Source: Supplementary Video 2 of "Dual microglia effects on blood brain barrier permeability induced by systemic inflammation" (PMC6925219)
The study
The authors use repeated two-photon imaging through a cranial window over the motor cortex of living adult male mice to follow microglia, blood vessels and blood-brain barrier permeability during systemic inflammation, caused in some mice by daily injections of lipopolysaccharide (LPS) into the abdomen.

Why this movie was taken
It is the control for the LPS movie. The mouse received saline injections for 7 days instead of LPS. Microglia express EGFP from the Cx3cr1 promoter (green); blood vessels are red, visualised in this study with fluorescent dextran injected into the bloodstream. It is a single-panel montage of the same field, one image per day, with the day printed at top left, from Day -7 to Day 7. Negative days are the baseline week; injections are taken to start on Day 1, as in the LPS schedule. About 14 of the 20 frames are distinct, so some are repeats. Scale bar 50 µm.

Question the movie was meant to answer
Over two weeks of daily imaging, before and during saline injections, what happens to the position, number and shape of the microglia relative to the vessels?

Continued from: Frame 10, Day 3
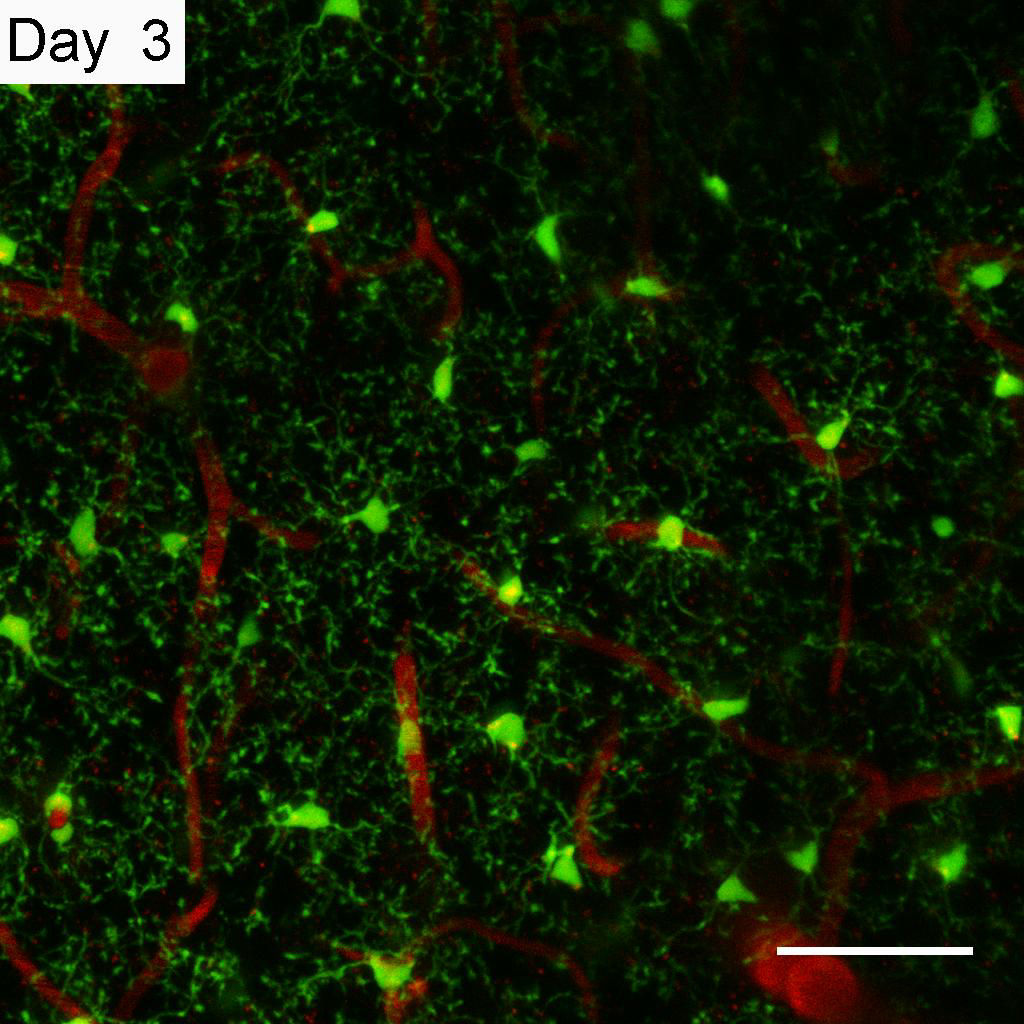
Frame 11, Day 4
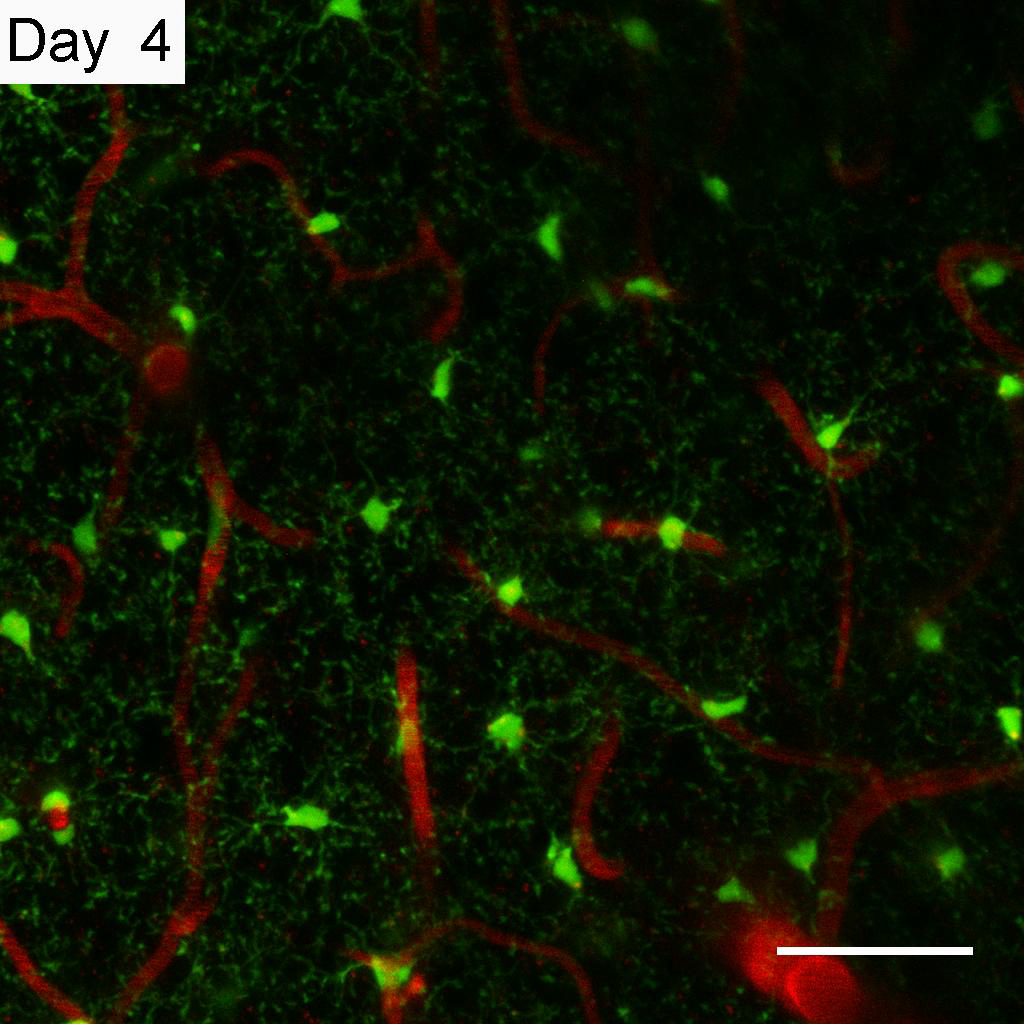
One microglia probably changes address on the fourth saline day, while nearly every other soma is matched and no group moves onto vessels. The spindle-shaped cell that dimmed at Day 3 is gone from its place, and a rounded soma now sits about 14 µm away at the capillary end its thick process had been pointing to. The simplest reading is that the soma moved along its own leading process to the vessel. The vessels look much as they did at Day 3, so a depth shift alone explains this less well, though two different cells remain possible. A small mobile fraction is normal: about 5% of cortical microglia moved within a day in uninjured mice (PMC10629543).

The soma beside the large vessel is dimmer but has not advanced toward it. The cell capping a capillary seen end-on has kept its main cap there since Day -7, while the second cap opposite comes and goes with the plane.

A faint EGFP-positive body now lies along a vessel just below its fork; its origin is unclear. The microglia beside the curved capillary narrows the ring beside its soma to a compact lobe, possibly a closing phagocytic cup. The mesh dims field-wide, as on Day 1, and dextran shows no obvious leak.

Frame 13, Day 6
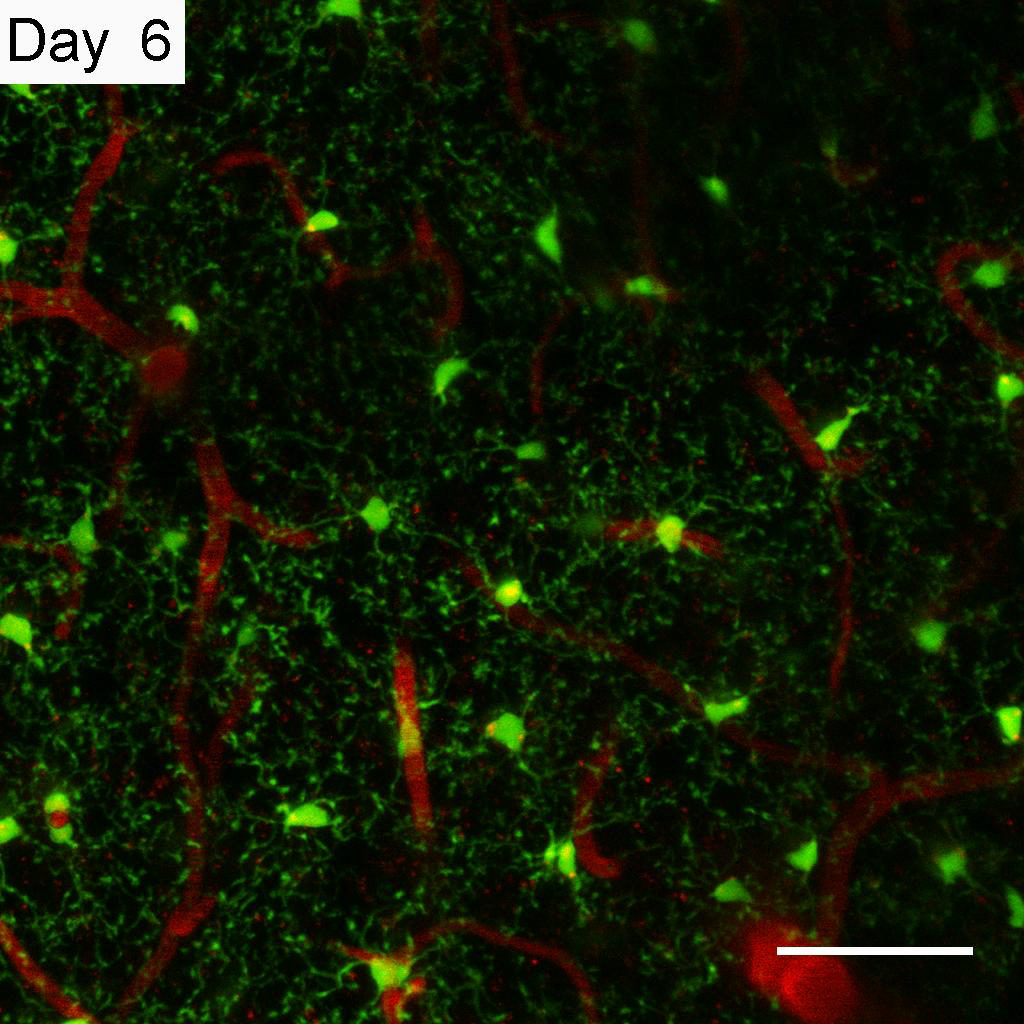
The microglia remain anchored through six saline days, and the one that probably relocated keeps its new address. Its rounded soma stays by the capillary end at Days 5 and 6 while its old position stays empty, even though Day 5 partly recovers other cells that were dim at Day 4. A lasting move therefore fits better than a passing depth shift. No other cell shifts onto a vessel.

The soma beside the large vessel drops out at Day 5 and returns in the same place at Day 6, which fits a stationary cell at varying depth far better than migration. The faint body along the forked vessel is gone by Day 5, so it gives no support for a lasting arrival there.

The mesh recovers at Day 5 and stays full at Day 6, again favouring poor detection over retraction at Day 4. The capillary-fork cell regains a thick process pointing away from the vessel by Day 5, as at Day 2, so it probably remodels this branch repeatedly around a fixed soma. A mid-field spindle-shaped cell bends into a crescent between Days 5 and 6.

Specks at several soma margins stand out more, probably lysosomal autofluorescence, though dextran uptake is possible. No obvious leak accompanies them.

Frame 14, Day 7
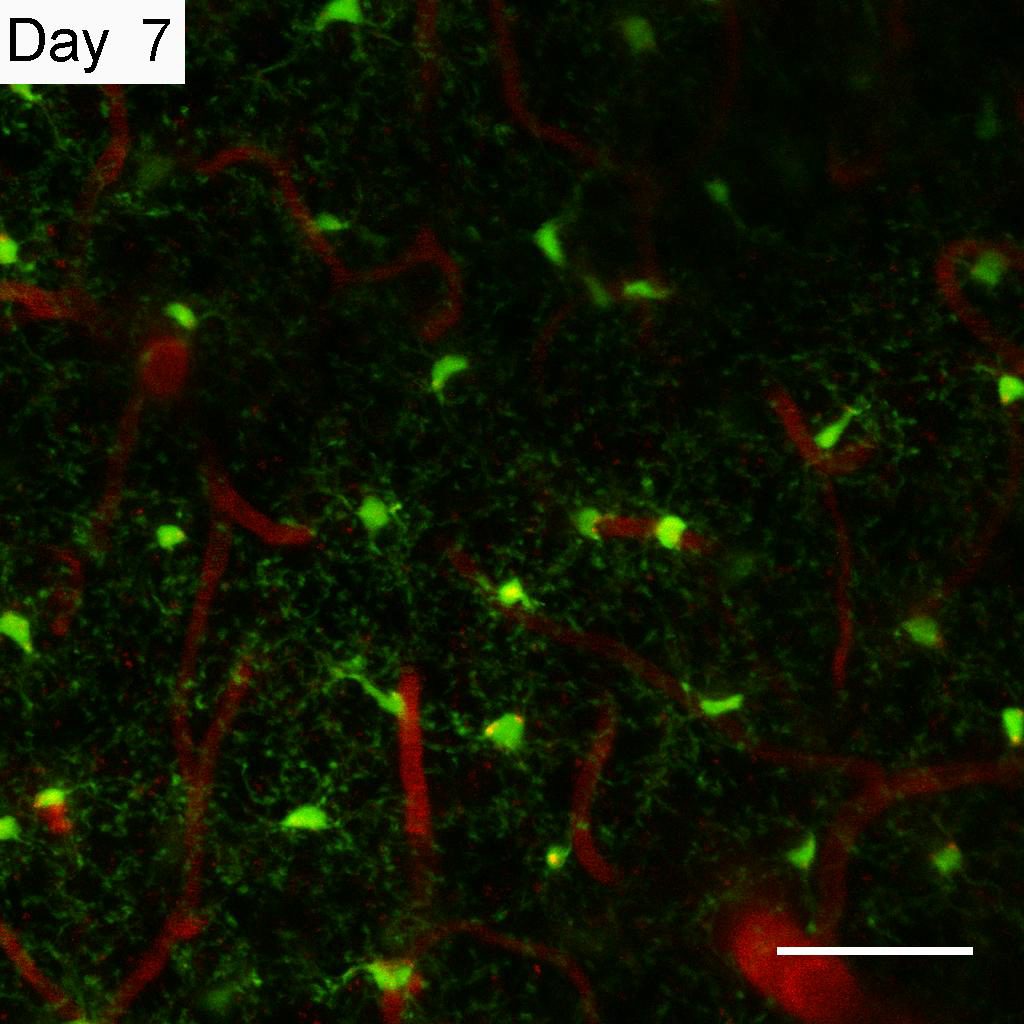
The microglia finish the saline week mostly anchored, but two single cells change sharply. The cell on the straight capillary, which overlapped the lumen at the same spot on every earlier day, now has its soma against the wall about 10 µm along the vessel, with a thick process reaching roughly 17 µm into the tissue. Because earlier days at several depths all showed the old position, a short slide along the vessel is likelier than a new slice, and it keeps contact that already existed.

The microglia beside the curved capillary shrinks to a small body of about 30 µm² in profile, against 65 to 95 before, with a bright core also visible in the dextran channel and few processes left. This could be early degeneration, withdrawal around lysosomal material, or a cell that has moved partly out of the plane.

The cell relocated at Day 4 is still at its capillary end. The end-on capillary shows one cap again, as on most baseline days, and is cut more obliquely; one soma near the large vessel fades and the short-segment partner brightens, all favouring a modest depth shift. The mesh is dim again, so retraction stays unproven.

With no obvious dextran leak, the two-week record shows mostly stable somata and occasional individual moves, not collective saline-induced recruitment.

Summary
Resting microglia divide the cortex into territories: somata stay anchored while processes sample the tissue, with some cells sitting directly on capillaries. Of 28 somata that could be followed across the two weeks, 24 lie within about 3 µm of their baseline position at Day 7, and no group moves onto vessels.

A few individuals depart from this. Between Days 3 and 4 a spindle-shaped cell gives way to a rounded soma about 14 µm away, at the capillary end its process had pointed to, and that soma stays there to Day 7. At Day 7 the straight-capillary cell lies about 10 µm further along its vessel. Shapes also change: the fork cell repeatedly loses and regains a thick process, and a mid-field cell goes from broad and angular (to Day -2) to spindle-shaped (from Day -1) to crescent-shaped (by Day 6).

Depth shifts explain most apparent turnover. Days -1 and 1 show nearly the same vessel profiles, as do Days 3, 4 and 6, and Day -3 is close to these; the Day -7 plane is not closely revisited after baseline. The soma beside the large vessel at Day 3 is already present at Day -3, so it was not recruited. Dextran outside the vessels shows no rising trend.

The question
Microglia mostly keep their positions through baseline and saline, with no collective move toward vessels, while their branches and some soma shapes remodel. The low level of individual movement fits other work in uninjured cortex, where about 5% of microglia moved within a day (PMC10629543) and somata were re-identified in place over 14 days (PMC8341987). So single arrivals at a vessel can happen without LPS, and they set the background against which LPS should be judged. In the companion LPS movies, by contrast, many cells stretch along vessel walls during the injection week.

The movie answers position clearly for the population and shape partly, because the fine mesh dims at Days 1, 4 and 7 in a way that could be poor detection. It answers number only partly: no wave of gain or loss appears, but somata enter and leave one thin plane. One animal and one field cannot give the size of an inflammatory effect.

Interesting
1. The 14 µm relocation ends on a capillary during saline. The old site is empty and the new one filled on all four days from Day 4, including Days 5 and 7, whose planes are close to Day 2, when the cell was still at its old site. Confidence that a soma moved is moderate; that saline caused it, very low. Daily z-stacks with single-cell tracking would test it.

2. The straight-capillary cell holds one spot for 13 imaging days, then appears about 10 µm along the wall with a thick branch. Branches enter the same neighbouring tissue at Days -7, -6 and, more thinly, 5, so it may reuse a preferred route. Confidence in the slide is moderate, in the route low; z-stacks every few minutes and every day would distinguish these.

3. The cell beside the curved capillary shows a ring, then a lobe, beside its soma from Day 3 to Day 6, and at Day 7 shrinks to about 30 µm² with a bright core in the dextran channel. This could be process withdrawal around engulfed or lysosomal material, early degeneration, or just the cell's edge. Confidence is low; spectral imaging before dextran injection, later re-imaging, and CD68 and cleaved caspase-3 staining would help.

